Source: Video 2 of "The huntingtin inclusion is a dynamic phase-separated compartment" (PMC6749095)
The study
The authors express exon 1 of human huntingtin with an expanded 72-glutamine repeat, fused to GFP (mHtt(72Q)-GFP), constitutively from a low-copy plasmid in living budding yeast (Saccharomyces cerevisiae, BY4741 background). They use light microscopy to study the structure and behaviour of the inclusions that this protein forms.

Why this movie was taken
It is part of the description of inclusion behaviour in live cells, and shows two inclusion types in one field: an ovoid inclusion body (IB, lower cell, according to the caption) and a cluster-like inclusion (CLI, upper cell). Green is mHtt(72Q)-GFP; there is no second marker. It is a single panel and a single optical plane, so objects outside the plane are not seen. Contrast was set so that both inclusions can be shown, which saturates the CLI. The caption gives a 1-min time-lapse at 32 frames per second, played at 150 (about 5x). The file has 1469 frames. No clock or scale bar is visible in the frames provided.

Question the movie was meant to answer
How does the position of each type of inclusion behave over about a minute, and do the two types differ?

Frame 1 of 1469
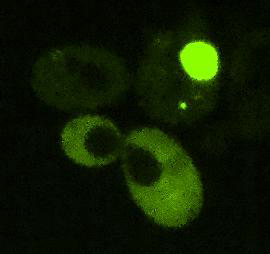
These budding yeast constitutively make mHtt(72Q)-GFP, a huntingtin fragment whose expanded polyglutamine stretch drives it to self-associate. The GFP reports both soluble protein and inclusions. Soluble protein diffuses through the cytosol, while aggregation gathers it into an ovoid inclusion body (IB) or a cluster-like inclusion (CLI). The movie asks whether each type stays put or wanders over about a minute, which bears on whether it is tethered or free in a crowded cytoplasm.

The upper cell already holds a mature CLI at its periphery. It also carries at least two much smaller aggregates: a compact, bright focus, and a fainter speck lying between that focus and the CLI. Saturation hides the CLI's internal structure and probably exaggerates its size. Its cytosol is nearly dark, consistent with the CLI having drawn in most of the soluble pool. The dim neighbour without an obvious large inclusion warns that low expression, or an inclusion out of plane, can look similar.

The lower cell and the smaller cell touching it, possibly its daughter, keep abundant diffuse mHtt. Each has a rounded compartment that excludes the protein, most likely the vacuole. The lower cell's IB is not distinguishable here; it probably lies outside the optical plane, so its absence does not mean that the cell is free of aggregate.

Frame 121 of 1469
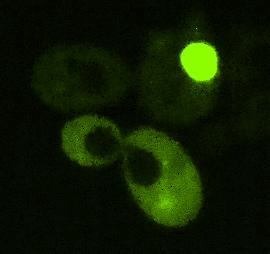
The IB in the lower cell is moving through the cytoplasm and is now entering the optical plane. A broad, soft-edged patch of concentrated mHtt brightens on the far side of the vacuole from the neighbouring cell, after only faint hints of it earlier. New assembly within what is probably a few seconds is unlikely, and the blurred edge suggests an existing body still partly out of focus, as suspected at the start. The cytosol around it stays rich in diffuse mHtt. A smaller speck also lights up at the vacuole margin in the second half of the interval and keeps its place there, so it is probably a small aggregate lodged beside the vacuole.

In the upper cell, the CLI holds its place at the periphery, while both small bodies are lost early. The fainter one goes first; the compact focus shifts by roughly its own width toward the CLI as it blurs. It most likely drifted out of plane, since it fades before reaching the CLI and no fusion is visible. Small size would favour such mobility, whereas the CLI is either anchored or simply too bulky to move far in this time.

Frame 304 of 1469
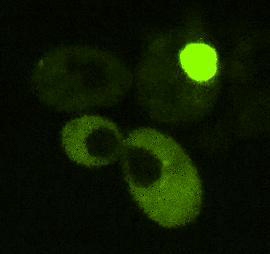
The IB crosses the optical plane and leaves it again, which confirms that the earlier soft patch was an existing body coming into focus. It sharpens into a compact, bright spot near the pole away from the neighbouring cell, moves sideways by slightly more than its own width in a mostly one-way path, then blurs and disappears. Dissolution is unlikely: the blur mirrors its arrival, and the surrounding diffuse mHtt does not visibly brighten. Such displacement within about two to three seconds suggests that the IB is not rigidly tethered. Thermal jostling in the crowded cytoplasm could account for it, but one short, one-way crossing in a single plane cannot exclude active transport.

The CLI meanwhile keeps its place at the periphery, so the contrast between the two types strengthens, though its larger bulk alone could slow it.

The speck at the vacuole margin fades early in the interval and is visible again at the same spot only at the end. Return to one site makes a small vacuole-associated aggregate more plausible. Tiny specks come and go at different places in the dim cell, perhaps small mobile aggregates, but they are near the noise.

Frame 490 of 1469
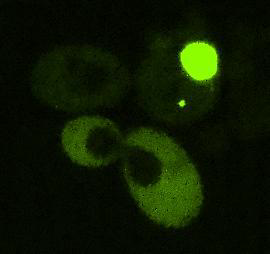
A small mHtt aggregate in the upper cell comes back into the optical plane, still separate from the CLI. It appears first as a faint blur, then within probably a second or two as a compact bright spot that shifts slightly sideways before nearly settling, close to where the bright focus lay at the start. This is probably that focus, which supports drift out of plane over fusion with the CLI, although its identity cannot be proved after the gap. New assembly at this speed is unlikely.

The CLI barely moves, and no fragment is clearly seen leaving it. Earlier in the interval a fainter speck shows briefly just off its rim, away from the site where the focus returns, so the upper cell still seems to hold a second small aggregate. The cytosol lets small bodies move in depth, while the CLI's stability could reflect its bulk, attachment or confinement at the periphery.

In the lower cell, the IB does not clearly return to focus, and diffuse mHtt stays abundant. The vacuole-margin speck persists at its spot for a while, then fades, so any hold there may be loose, or it may simply have left the plane.

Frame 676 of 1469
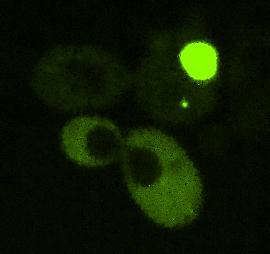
The small mHtt aggregate in the upper cell bobs out of the optical plane and back while barely changing its sideways position. It stays bright at first, fades to a faint blur, almost vanishes, then sharpens again within about its own width of where it began, over probably several seconds. Recovery as a compact spot argues against bleaching or dissolution, and supports the view that its earlier disappearance was also drift out of focus.

Slow, hindered diffusion in crowded cytoplasm would produce such local motion, but so would a loose tether or a pocket between organelles, and one plane cannot separate them.

The CLI stays in place, with no visible exchange or fusion with this neighbour. Early in the interval a second, fainter speck sits against the CLI's rim while the compact focus is also in view, so these are two separate bodies. Saturation hides whether the one at the rim is attached.

In the lower cell the IB remains out of plane and diffuse mHtt stays abundant. The vacuole-margin speck no longer stands out from the cytosol, so its earlier hold at that site was either temporary or has been carried out of view.

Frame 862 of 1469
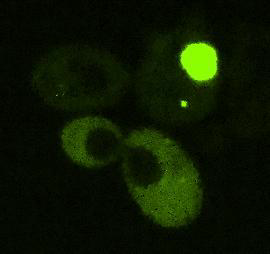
The small mHtt aggregate in the upper cell now stays in or very near the optical plane, jittering within about its own width over probably several seconds. It dims and looks ragged partway through, then returns as a compact spot, so a slight shift in depth, or motion while the image was being recorded, explains this better than remodelling. This longer residence strengthens the case for local hindrance, either a loose tether or a pocket between organelles, although slow diffusion of a dense particle could still look the same.

The CLI remains at the periphery and exchanges no visible material with its neighbour. With the small body also staying local, the CLI's stability is less distinctive over this interval; the sharper contrast is still with the IB, which has not clearly returned to the plane.

In the lower cell, a faintly dimmer region beside the vacuole may be the nucleus, partly excluding mHtt, but there is no nuclear marker. A faint speck near one spot in the dim cell late in the interval could be a small aggregate, though it is close to the noise.

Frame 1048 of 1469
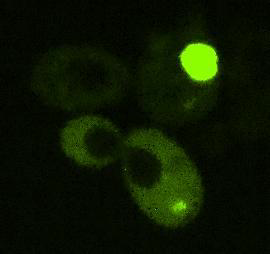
The IB in the lower cell re-enters the optical plane in the same region as before, between the vacuole and the far pole. It arrives in steps: a faint patch of mHtt brightens, nearly fades, then returns brighter and more compact, displaced toward the pole by about half its width. This back-and-forth looks more like jostling than steady directed transport, although active stirring of the cytoplasm could contribute. Its return also supports the earlier reading that it had left the plane rather than dissolved. The vacuole, and perhaps the nucleus, may restrict its range.

In the upper cell, the small aggregate dims to a blur, shifts sideways by no more than about its own width, and partly recovers while the IB is faint. Because the two brighten roughly in turn, a small focus shift could contribute to both. The vacuole outlines hardly change, however, and focus alone does not explain the IB's sideways shift relative to its own cell.

The CLI stays at the periphery, so the contrast with the IB persists, though saturation would hide small depth changes.

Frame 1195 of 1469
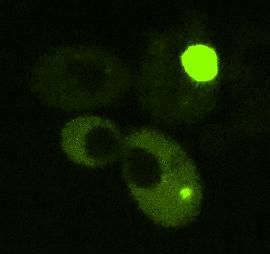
The IB wanders within the lower cell's cytoplasm, moving away from the far pole and along the cell's flank by a little more than its own width over probably several seconds. It is compact and bright near the pole at first, then fades and sharpens twice, each time reappearing a little farther from the pole. Such rapid recovery means it is bobbing through the optical plane, not dissolving and reassembling. Having moved poleward earlier, it has now reversed, which favours random jostling over sustained directed transport, though active stirring could still contribute.

In the upper cell, the small aggregate sharpens early on, with a fainter speck close beside it on the side toward the CLI. The pair look joined in some frames and separate in others. They may be two bodies passing close, or a small piece parting from the larger one; one plane cannot tell. Both are then nearly lost while the IB swings in and out of focus. The aggregate and IB were in focus together before this, and the vacuole outlines stay steady, so focus drift is unlikely to explain the swings.

The CLI keeps its place at the periphery, with no visible exchange with its neighbours. Bulk and attachment remain equally possible reasons.

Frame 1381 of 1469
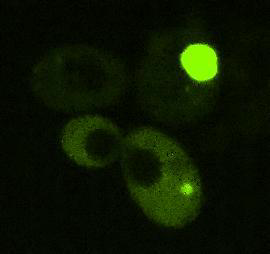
The IB keeps jostling within the lower cell's cytoplasm, but stays within roughly its own width along the flank instead of continuing away from the far pole. It steps toward the pole and back twice, each time by less than its own width, fades to a soft patch, then returns compact and ends slightly farther from the pole than it began, all over probably several seconds. These repeated reversals strengthen the case for random motion. The local range suggests hindrance by crowding or nearby organelles; it skirts the dimmer, possibly nuclear, region without entering it. It looks briefly elongated before fading, which fits an ovoid body turning, though motion during exposure could stretch it too.

In the upper cell, the small aggregate shows only as a faint blur at its usual site partway through. Later a compact speck appears about halfway between that site and the CLI, and by the end a speck lies close to the CLI's rim. With a second small body already seen beside the first, this need not be the same aggregate, so it says little about whether the usual one is tethered. No fusion is visible.

The CLI holds its peripheral place throughout, against an IB that never settles.

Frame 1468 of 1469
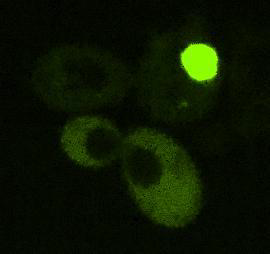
The IB sinks out of the optical plane again in the lower cell, probably within a second or so. Its compact spot spreads into a soft patch on the flank, leaving only a faint, broad haze slightly farther from the cell edge that fades by the end. As in earlier crossings, this fits movement in depth better than dissolution, and diffuse mHtt stays abundant with no clear rise.

In the upper cell, a faint aggregate touches the CLI's rim and is lost there. At the very end a brighter spot returns about half a CLI width from that rim, at the site the compact focus has occupied since the start. That is most simply the original focus coming back into plane, with the rim speck a second small body. If so, fusion of the rim speck with the CLI, hidden by saturation, cannot be excluded; one body that touched the CLI and moved back is also possible.

Over the whole movie, the CLI barely moves while the IB wanders reversibly, consistent with hindered random motion. One plane and one cell of each type cannot say whether the CLI is anchored or just bulky.

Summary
These yeast hold mHtt(72Q)-GFP as diffuse protein and as preformed aggregates, and the movie shows these aggregates moving rather than forming. The time scale is uncertain: at 32 frames per second the file lasts about 46 s, and 60 s if it spans the full minute.

In the lower cell, the IB came into the optical plane after frame 121, moved sideways by slightly more than its own width, and was gone by about frame 220 (7-9 s). It returned before frame 1048 (33-43 s), wandered along the flank with repeated reversals (in focus at 1195, 37-49 s), and sank away before 1468. Hindered random motion in crowded cytoplasm explains this best, with active stirring possible.

In the upper cell, the CLI kept its peripheral place throughout. At least two small aggregates came and went around it: a compact focus that kept returning to one site, and a fainter body seen beside the focus or at the CLI's rim. No fusion or shedding was clearly visible, though saturation could hide it. Diffuse mHtt dimmed gradually in all four cells, by roughly 30-40%. Bleaching is likelier than uptake, because the dimming includes cells without a visible large inclusion.

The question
The movie answers this partly. The two inclusions clearly differ. The CLI's centre stays within about a tenth of its width for the whole movie, while the IB covers about three of its own widths within the plane and also leaves it. Over 48 frames (about 1.5-2 s) the in-focus IB's mean squared displacement is more than 100 times the CLI's. Drift of the cells is much smaller than the IB's motion, and the vacuole outlines stay nearly steady, so stage or focus drift alone does not explain the difference.

The movie does not show why they differ. The CLI looks about four times as wide as the IB, so simple viscous drag would predict only a few-fold slower diffusion. Confinement, attachment or an elastic, crowded cytoplasm probably contributes. One plane hides the IB for long stretches, saturation hides CLI depth changes, and one example of each type cannot establish a rule.

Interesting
1. The upper cell's compact focus is held locally although it is smaller than the IB. When in focus (frames 1-30, 442-535, 676-920) its displacement stops growing after about a second, at about half its own width, and the spot in frame 1468 is at the same site. A loose tether or a pocket would do this. Small Htt103Q foci in yeast have been found associated with actin cables (PMC4117435), which offers one candidate. Confidence in local confinement is moderate to high, in its cause low. Fast 3D tracking with actin and organelle markers would test this.

2. The CLI keeps its orientation: the best match of its asymmetric outline to the start stays within about 3 degrees. A bulky but free body might slowly turn, so this hints at attachment or confinement, although the cell wall could also shape the outline. Confidence in the cause is low, because saturation masks its structure. Unsaturated imaging with a photobleached mark would reveal rotation, and actin or microtubule disruption would test for tethers.

3. The CLI cell has about a third as much diffuse mHtt signal as the IB cell. In mammalian cells, bright, poorly mobile huntingtin exon 1 assemblies drew in the cell's whole fluorescence (PMC5971205), so the CLI may have depleted the soluble pool. The dim neighbour is just as dark but lacks a visible large inclusion and shows only faint specks at changing places. It may have low expression or a hidden inclusion. Confidence in the difference is high, in its cause low. Z-stacks, an expression reference and time-lapse through CLI formation would separate these.

